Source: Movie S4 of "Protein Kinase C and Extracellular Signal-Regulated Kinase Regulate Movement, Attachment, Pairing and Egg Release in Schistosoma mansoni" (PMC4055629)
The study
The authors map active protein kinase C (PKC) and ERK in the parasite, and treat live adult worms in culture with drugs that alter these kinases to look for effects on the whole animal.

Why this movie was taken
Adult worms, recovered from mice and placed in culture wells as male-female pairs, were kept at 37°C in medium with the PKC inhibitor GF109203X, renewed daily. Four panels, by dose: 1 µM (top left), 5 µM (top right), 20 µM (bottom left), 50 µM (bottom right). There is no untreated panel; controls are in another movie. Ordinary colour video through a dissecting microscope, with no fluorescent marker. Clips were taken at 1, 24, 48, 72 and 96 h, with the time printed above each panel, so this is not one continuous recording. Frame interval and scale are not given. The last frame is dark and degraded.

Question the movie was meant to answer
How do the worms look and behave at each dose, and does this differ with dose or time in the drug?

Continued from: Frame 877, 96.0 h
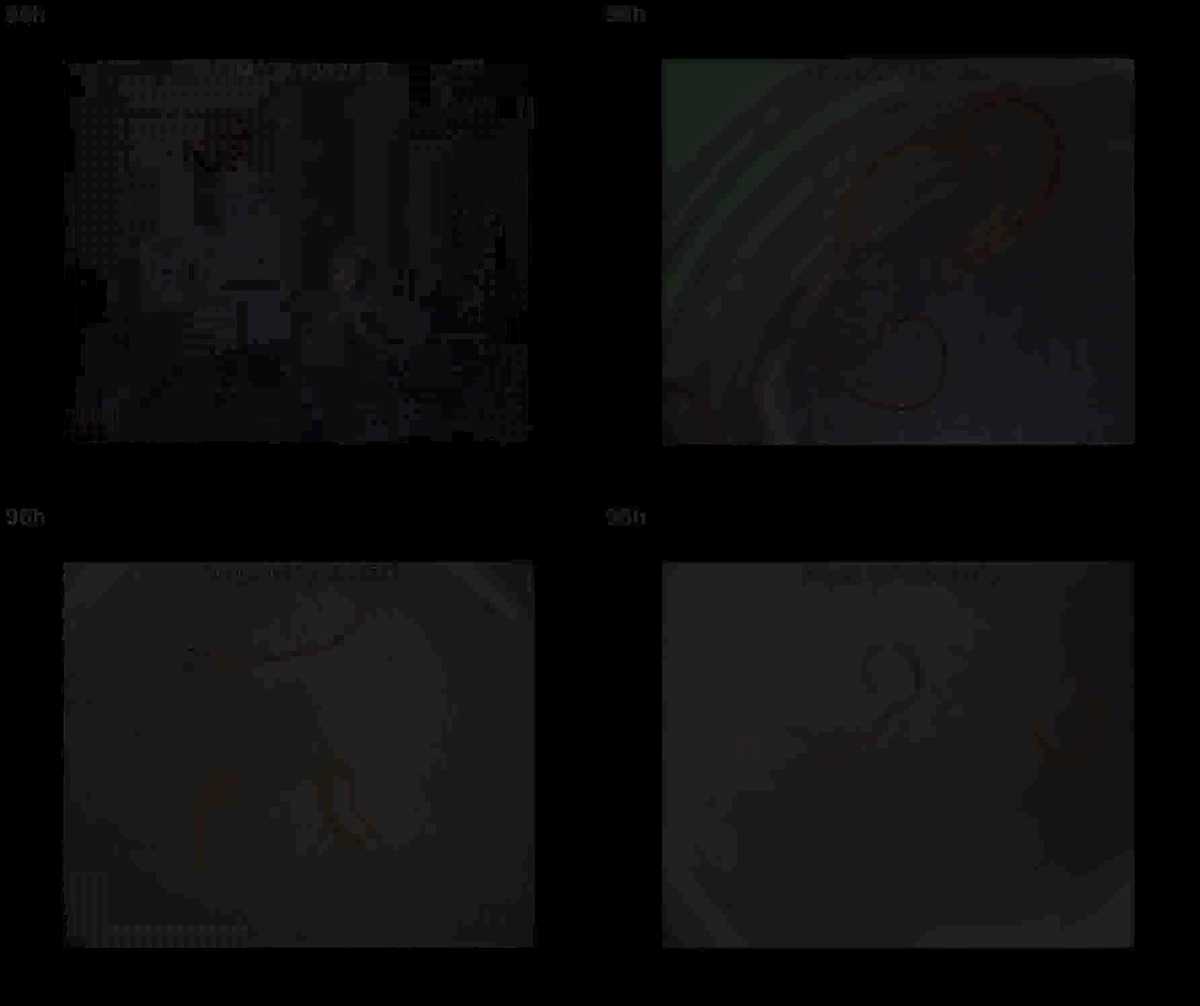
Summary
A male schistosome holds the female in his ventral canal, and nerve-driven body-wall muscle bends, lengthens and coils both worms. At 1 h in GF109203X, worms at every dose could still shorten and relax, but 5 and 20 µM couples were already packed into tight coils, and one slender worm, probably female, was free at 20 µM. By 24 h both 20 µM couples had split and the 50 µM pairings had mostly failed, while the males moved little. The 5 µM couples still bent strongly, and an extended 1 µM couple seemed to crawl. At 48 h the 20 µM males barely moved and 50 µM bending was sparse and local. By 72 h one 5 µM couple had separated, and both 50 µM males lay in tight, motionless coils. At 96 h only 1 µM worms made large bends. At 5 µM movement was slight; at 20 µM it was sparse, though one male still drew in his hooked limb; the two visible 50 µM worms were still. PKC inhibition probably impairs neuromuscular control, but off-target kinase effects or general toxicity could do the same.

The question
The movie answers this largely. Movement and pairing decline with dose and time: all doses move at 1 h (1.0 to 20.1), couples at 20 and 50 µM separate by 24 h (20.3 to 39.0), loss reaches 5 µM by 72 h (58.3 to 76.7), and 1 µM worms still bend strongly at 96 h (89.1 to 95.8). The separate control movie supports a drug effect: untreated couples stay joined to 96 h and curl more loosely. The share of worm outline that changed over a fixed number of frames at 72 and 96 h was about 0.63 and 0.42 in controls, 0.53 and 0.61 at 1 µM, 0.2 at 5 µM, 0.1 at 20 µM and 0.02, close to the noise, at 50 µM. These are rough, since magnification and contrast differ. A female end outside the canal is also seen in controls, so exposure alone is not drug-induced. One 1 µM male looks single by 72 h, but a female who had emptied her gut could be missed. GF109203X does lower PKC activation in this parasite, and in larvae it cut movement at 24 and 48 h but not at 2 h (PMC5071895), a similar delay. With about two couples per dose, short clips and unfilmed separations, the movie cannot give timing, prove PKC is the target, or separate paralysis from death. The first frame is out of sequence, and the last adds nothing.

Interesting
First, the male's grip may fail before bending does. The 20 µM males were already single at 24 h yet could still close into rings. Holding her may need sustained tone or contact sensing that bending does not. Moderately sure; continuous filming with controls, scoring grip and bending separately, would test it.

Second, females may keep moving longer than males: at 24 h one 50 µM female swung while both males were nearly still, at 48 h slender 20 µM worms tightened loops, and at 96 h the separated 5 µM female still reshaped her coil. However, one 50 µM slender worm stayed frozen at 48 h, and at 96 h a 20 µM male still contracted. Low confidence; dose single-sex worms, track movement and compare drug uptake and PKC activity.

Third, 50 µM males went from open curves at 24 h to tight coils at 72 h, and the one visible at 96 h was an open C. This could be contracture followed by muscle failure, or handling. Low confidence; film undisturbed worms with viability staining, tension recording and drug washout.

